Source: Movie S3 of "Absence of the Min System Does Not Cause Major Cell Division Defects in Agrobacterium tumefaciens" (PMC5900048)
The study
The authors delete minC, minD, minE or the whole minCDE locus in this rod-shaped bacterium, which elongates from one pole (the growth pole), and examine cell shape, constriction sites, FtsZ position and chromosome segregation. In E. coli, MinC inhibits FtsZ assembly, and MinE releases the MinCD complex from the membrane.

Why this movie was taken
It follows FtsZ over time in live cells lacking minE. Cells carry a plasmid expressing FtsZ-GFP constitutively at a low level. Grey is phase contrast, showing cell outlines; green is FtsZ-GFP, showing where this division protein is located. Single panel; cells grow on an ATGN agarose pad. Frames are 10 min apart, 30 frames (about 4.8 h). No clock or scale bar is visible in the frames checked.

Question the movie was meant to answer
Without MinE, where is FtsZ along the cell over time, and where, if anywhere, does the cell constrict and divide?

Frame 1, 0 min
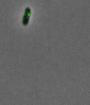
This is a single *Agrobacterium* rod whose division machinery must choose a site without MinE. FtsZ, a tubulin-like GTPase, polymerises beneath the inner membrane into a ring that recruits the septal wall builders. In wild-type *Agrobacterium*, which elongates from one pole, other work shows FtsZ at the growth pole early in the cycle, then moving to near midcell before constriction. In *E. coli*, MinD holds MinC on the membrane, where it inhibits FtsZ assembly, and MinE releases the complex, keeping inhibition strongest at the poles. Losing MinE there spreads inhibition along the whole membrane and blocks division, so the test is whether this cell also fails to divide, divides in the wrong place, or compensates.

At this point the cell is short, with no clear constriction, consistent with an early stage of the cycle. FtsZ-GFP is already concentrated in one patch, between midcell and one pole and toward one flank, with only faint signal elsewhere, so loss of MinE has not prevented FtsZ from accumulating locally. The patch could be an immature ring, an off-centre assembly, or FtsZ leaving the growth pole; one frame cannot say which pole is growing. Its flank position may partly reflect misalignment between the two channels.

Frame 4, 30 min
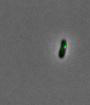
FtsZ keeps gathering on the same side of midcell. FtsZ-GFP spreads through the central region at 10 min, collects again into a broad patch about two-fifths of the way from the nearer pole at 20 min, and by 30 min forms a compact, bright focus about a third of the way from that pole, close to the patch seen at 0 min. The flank opposite the focus dips very slightly, while the flank under it is hidden by the FtsZ-GFP signal itself, so a paired constriction cannot be read here. If a dip on both flanks appeared and persisted, it would suggest that a Z-ring is directing septal wall synthesis off centre.

FtsZ filaments exchange subunits within seconds in other bacteria, so the patch could have dispersed and reassembled. However, the cell shifts on the pad between frames, so focus or channel offset could also explain the change in sharpness and the flank position. The cell has lengthened only slightly, by less than a tenth, which is too little to identify the growth pole. So far, lack of MinE has not prevented FtsZ from gathering away from the poles.

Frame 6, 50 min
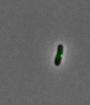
FtsZ remains in one assembly as the cell elongates, and that assembly now lies closer to midcell, probably because new wall is being added at one end. The FtsZ-GFP focus was about a third of the way from the nearer pole at 30 min, is slightly further along at 40 min, and is approaching the middle by 50 min, while the cell has lengthened by about a sixth.

The distance from the focus to the farther pole hardly changes, at a little over two cell widths, so nearly all the added length lies between the focus and the originally nearer pole. That makes this pole the candidate growth pole, and FtsZ need not have moved along the wall to end up near midcell. A small redistribution by subunit turnover cannot be excluded, and the focus still overhangs one flank, which may be channel misalignment.

The slight dip suggested at 30 min has not deepened; the outline now looks more like a gentle bend, so constriction is not established. FtsZ is not collecting at either pole, which so far argues against lack of MinE barring it from midcell.

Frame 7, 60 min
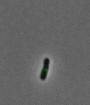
FtsZ stays in the central part of the cell, but its assembly looks looser than at 50 min. The compact FtsZ-GFP focus has given way to a dimmer, broader signal that reaches both flanks near midcell and extends into the wider half. Subunit exchange could have loosened an immature ring, yet the signal also dispersed and refocused between 10 and 30 min. A small focus change as the cell shifted could do the same, so this is not evidence that the ring has disassembled. Signal on both flanks fits a band across the cell, and makes channel offset a more likely part of the earlier one-sided position.

The cell is slightly longer, and its slimmer half now meets the wider half at a shallow bend. The slimmer half may contain newer wall, but the growth pole remains unproven. The outline shows no paired indentation, so FtsZ has probably not yet driven constriction. Neither pole has gained a distinct FtsZ focus.

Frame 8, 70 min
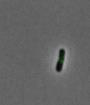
FtsZ holds its densest assembly at the bend near midcell while the cell lengthens only slightly. The brightest FtsZ-GFP is still about halfway along the cell and again favours one flank, with a trace on the other, as expected for a tilted or incomplete band. This weakens the idea that the looser signal at 60 min meant the assembly was coming apart.

The fainter FtsZ-GFP around it has switched from the wider half to the slimmer half. Unassembled FtsZ diffuses through the cytoplasm within seconds, so it should not favour one half for long. FtsZ filaments could have spread toward the slimmer half, but the cell also moved on the pad, and channel offset or compression could explain such a weak asymmetry.

The bend is more distinct, with a shallow concavity on one flank but no matching indentation opposite, so FtsZ is still not clearly driving constriction. Neither pole has a separate FtsZ focus.

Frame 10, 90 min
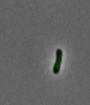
FtsZ no longer shows a distinct assembly at the bend, although the cell keeps elongating. The bright midcell FtsZ-GFP seen at 70 min is already lost at 80 min, leaving very faint signal, and by 90 min only a weak, broad enrichment lies in the wider half. An immature ring may have come apart into short filaments and free subunits, which GTP hydrolysis makes possible within minutes. Yet dispersal should brighten the rest of the cell, and here the whole cell's visible signal more than halves by 80 min and partly recovers by 90 min. Loss of focus, or diffuse FtsZ too dim to display, must therefore contribute, and disassembly is only possible.

The faint signal has favoured the wider, slimmer and again wider half since 60 min. In *E. coli*, pole-to-pole Min oscillation requires MinE, so that mechanism is an unlikely cause here; weak signal and video compression are simpler explanations.

The cell is about 7% longer than at 70 min, so growth continues without a visible FtsZ band. The bend persists with no paired indentation, and so the cell shows no clear constriction.

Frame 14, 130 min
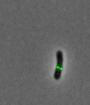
FtsZ has probably assembled into a Z-ring slightly off centre, without MinE. At 100 and 110 min FtsZ-GFP stays weak and diffuse. A thin streak with a small focus at one flank appears near the bend at 120 min, and by 130 min a bright, slightly tilted band crosses the cell. Its two bright spots near opposite flanks fit a ring seen from the side, where more FtsZ lies along the line of sight. The rest of the cell is darker, so subunits were probably recruited from the cytoplasm, although better focus or display scaling could exaggerate the contrast. The return of signal makes bleaching an unlikely cause of the earlier loss.

The ring lies about two-fifths of the way from the wider half's pole. The cell has lengthened by roughly 15%, apparently mostly on the slimmer side of the bend, which tentatively favours that side's pole as the growth pole. Paired indentation is still not clear, so ring assembly seems to precede visible constriction.

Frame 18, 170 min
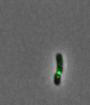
FtsZ keeps its ring in place for 40 minutes, and the cell is probably beginning to constrict there without MinE. The FtsZ-GFP band overhangs one flank at 130 and 140 min, probably through channel offset; from 150 to 170 min it is a compact signal still about as long as the cell is wide, and it dims only slightly by 170 min. Closure of the ring is therefore not yet visible. The cell itself changes more: the bend at the ring, stable until 150 min, almost straightens by 170 min, while a step sharpens on one flank and the opposite flank narrows only weakly. A thinning septal wall would let the two halves swing like this, so early constriction is likely, though the swing alone does not prove it.

The cell lengthens by about a tenth, mostly between the ring and the slimmer half's pole, while the other side barely grows. This supports the slimmer half's pole as the growth pole and leaves the ring nearer the opposite, probably old, pole.

Faint FtsZ-GFP increases in the slimmer half by 170 min, and a small second spot lies just beyond the ring in the wider half. The ring may be releasing subunits, but display scaling could contribute, and the asymmetry does not establish that the two cytoplasms have separated.

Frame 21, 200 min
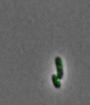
The cell has almost certainly divided at its off-centre Z-ring without MinE. At 180 min the FtsZ-GFP band still crosses the junction, both flanks are notched, and the shorter half has swung past straight so that the two halves are stepped sideways. By 190 min that band has gone and the two ends are clearly offset, and by 200 min the new ends lie side by side, as expected once the septal wall is split and growing daughters push past each other. Ring loss and final separation therefore fit best between 180 and 190 min, although no membrane or cytoplasmic marker reports when the cytoplasms parted.

The daughters are unequal, the slimmer half's roughly one and a half times longer, matching the ring's position.

Ring FtsZ has probably been released and shared between them. The longer daughter has a patch near its middle at 190 min that fades by 200 min, when the shorter daughter shows one near the contact. This could be FtsZ left at a new pole, but the overlapping ends and possible channel offset prevent assigning it to one.

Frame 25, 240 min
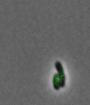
Two separate daughters now grow side by side, confirming that the cell divided without MinE. The longer daughter's new end slides along its sister almost to the sister's old pole. The pair becomes more compact although each cell lengthens by roughly 10 to 15%, so sliding and reorientation outpace growth. Other work shows *Agrobacterium* daughters growing from their new poles, which could help drive this, but no marker here locates wall synthesis.

FtsZ again gathers in the central part of both daughters. In the longer one, a strong midcell FtsZ-GFP focus at 210 min disperses, and a faint band appears near the middle at 240 min. In the shorter one, the signal stays broadly central with a changing bright spot, making residue at its new pole a less likely explanation for the 200 min patch. These are probably immature assemblies, though focus and overlap affect their brightness. Neither daughter shows a new constriction or stable ring.

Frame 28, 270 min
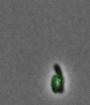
Both daughters keep elongating without MinE, and FtsZ is gathering again in the central part of the shorter one, somewhat toward its new pole, though not yet as a convincing ring. There, FtsZ-GFP is broad at 250 min, spans much of the cell's width at 260 min, and is brightest beside the sister at 270 min. Short filaments may be condensing into an immature assembly, but the bright phase-contrast seam between the touching cells probably adds to this spot, which also cannot be assigned firmly to one daughter.

In the longer daughter, FtsZ stays faint around its central region, without the strong focus of 210 min, and its free old-pole end remains nearly empty. FtsZ therefore still avoids the visible poles.

Each daughter lengthens by about 15%, and the longer one's new end draws level with its sister's old pole, so sliding has continued. Neither shows paired indentation, so a second division has not visibly begun.

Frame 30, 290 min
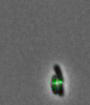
Both daughters have probably assembled Z-rings away from their poles, without MinE. The longer daughter comes first: at 280 min FtsZ-GFP forms a band across it, and by 290 min the band is narrower and brighter. The shorter daughter goes from broad signal to a band alongside by 290 min, though spillover from its touching sister makes this ring less certain. FtsZ was probably recruited from the cytoplasm, as signal elsewhere is lower, but display scaling may exaggerate this.

The longer daughter's band lies near midcell, slightly closer to its new pole, while the shorter daughter's lies more clearly off centre, about a third to two-fifths of the way from its new pole. If each cell goes on growing from its new pole, these sites would shift toward the middle. The longer daughter gains almost a tenth in length, and its new end now extends past its sister's old pole, consistent with growth there but not proof of it.

The rings appear about 90 to 100 min after division, with no paired indentation, so no second constriction is seen before the movie ends. In this lineage, losing MinE allows ring assembly and one off-centre division, unlike *E. coli*, in which loss of MinE lets MinCD cover the whole membrane and block division (PMC6803595).

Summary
FtsZ polymerises beneath the inner membrane into a Z-ring that recruits the septal wall builders. Here a cell lacking MinE elongates while FtsZ-GFP gathers loosely off centre from 0 to 30 min and near midcell from 50 to 70 min. The visible signal is faint from 80 to 110 min, possibly because an immature assembly came apart, though the whole cell dims, so focus or display limits contribute. A stable band appears by 130 min, about two-fifths of the way from one pole. The cell's bend straightens and notches develop there by 170 to 180 min, the band disappears by 190 min, and two daughters lie side by side by 200 min, the longer roughly one and a half times the shorter.

From 0 to 180 min the bend, and FtsZ whenever it is concentrated, stay about two cell widths from the wider half's pole, while nearly all added length lies on the other side. This is expected of polar elongation and makes the slimmer half's pole the probable growth pole, though no marker shows new wall. After division, each daughter lengthens by about 40% by 290 min and slides along its sister. FtsZ stays mostly central in both, forming bands across them at 280 to 290 min.

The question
Partly answered. In this cell, FtsZ occupied the central region, not the poles, and its stable ring formed off centre, nearer the probable old pole (130 min). The cell then constricted and divided there, giving two unequal daughters (170 to 200 min). Both daughters later placed FtsZ bands away from their poles (290 min), the shorter one's less certainly, and neither had visibly constricted by the end. MinE was therefore not required for ring assembly or division here, unlike *E. coli*, in which cells without MinE become filamentous because MinCD blocks division along the whole membrane (PMC6803595).

The movie alone cannot show whether this placement is abnormal: it follows one lineage, includes no wild-type cell, and depends on extra, tagged FtsZ. In the study's wild-type movie, one cell holds its ring close to midcell before dividing, so the off-centre site here may reflect loss of MinE, but two cells cannot establish that. The exact match of movie to strain is also uncertain.

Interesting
1. The daughters form bands within about 10 min of each other despite a length ratio near 1.7. Ring timing may follow time since birth or chromosome state more than absolute length. Confidence is low to moderate, because signal may spill between touching cells. Tracking separated daughters of many sizes, with a labelled replication origin, would test it.

2. The mother's early FtsZ foci and its later ring lie at nearly the same distance from the old pole, although visible FtsZ fades in between. Polar growth alone could carry one site from nearer the growth pole, through midcell, to nearer the old pole. The division site may therefore be marked early, with the mature ring forming late enough to end up off centre. Confidence is moderate for the position but low for the cause, since focus varies. Labelled FtsA or a later division protein, imaged in Z-stacks, would help.

3. The mother's ring lies nearer its probable old pole, whereas the daughters' bands lie nearer their new poles, the shorter one's more clearly. These may be stages of one process, because further new-pole growth would shift the daughters' bands toward midcell or beyond, as it did the mother's site. Confidence is low. Longer imaging, with new wall pulse-labelled by fluorescent D-amino acids in wild-type and *minE* cells, would test this.

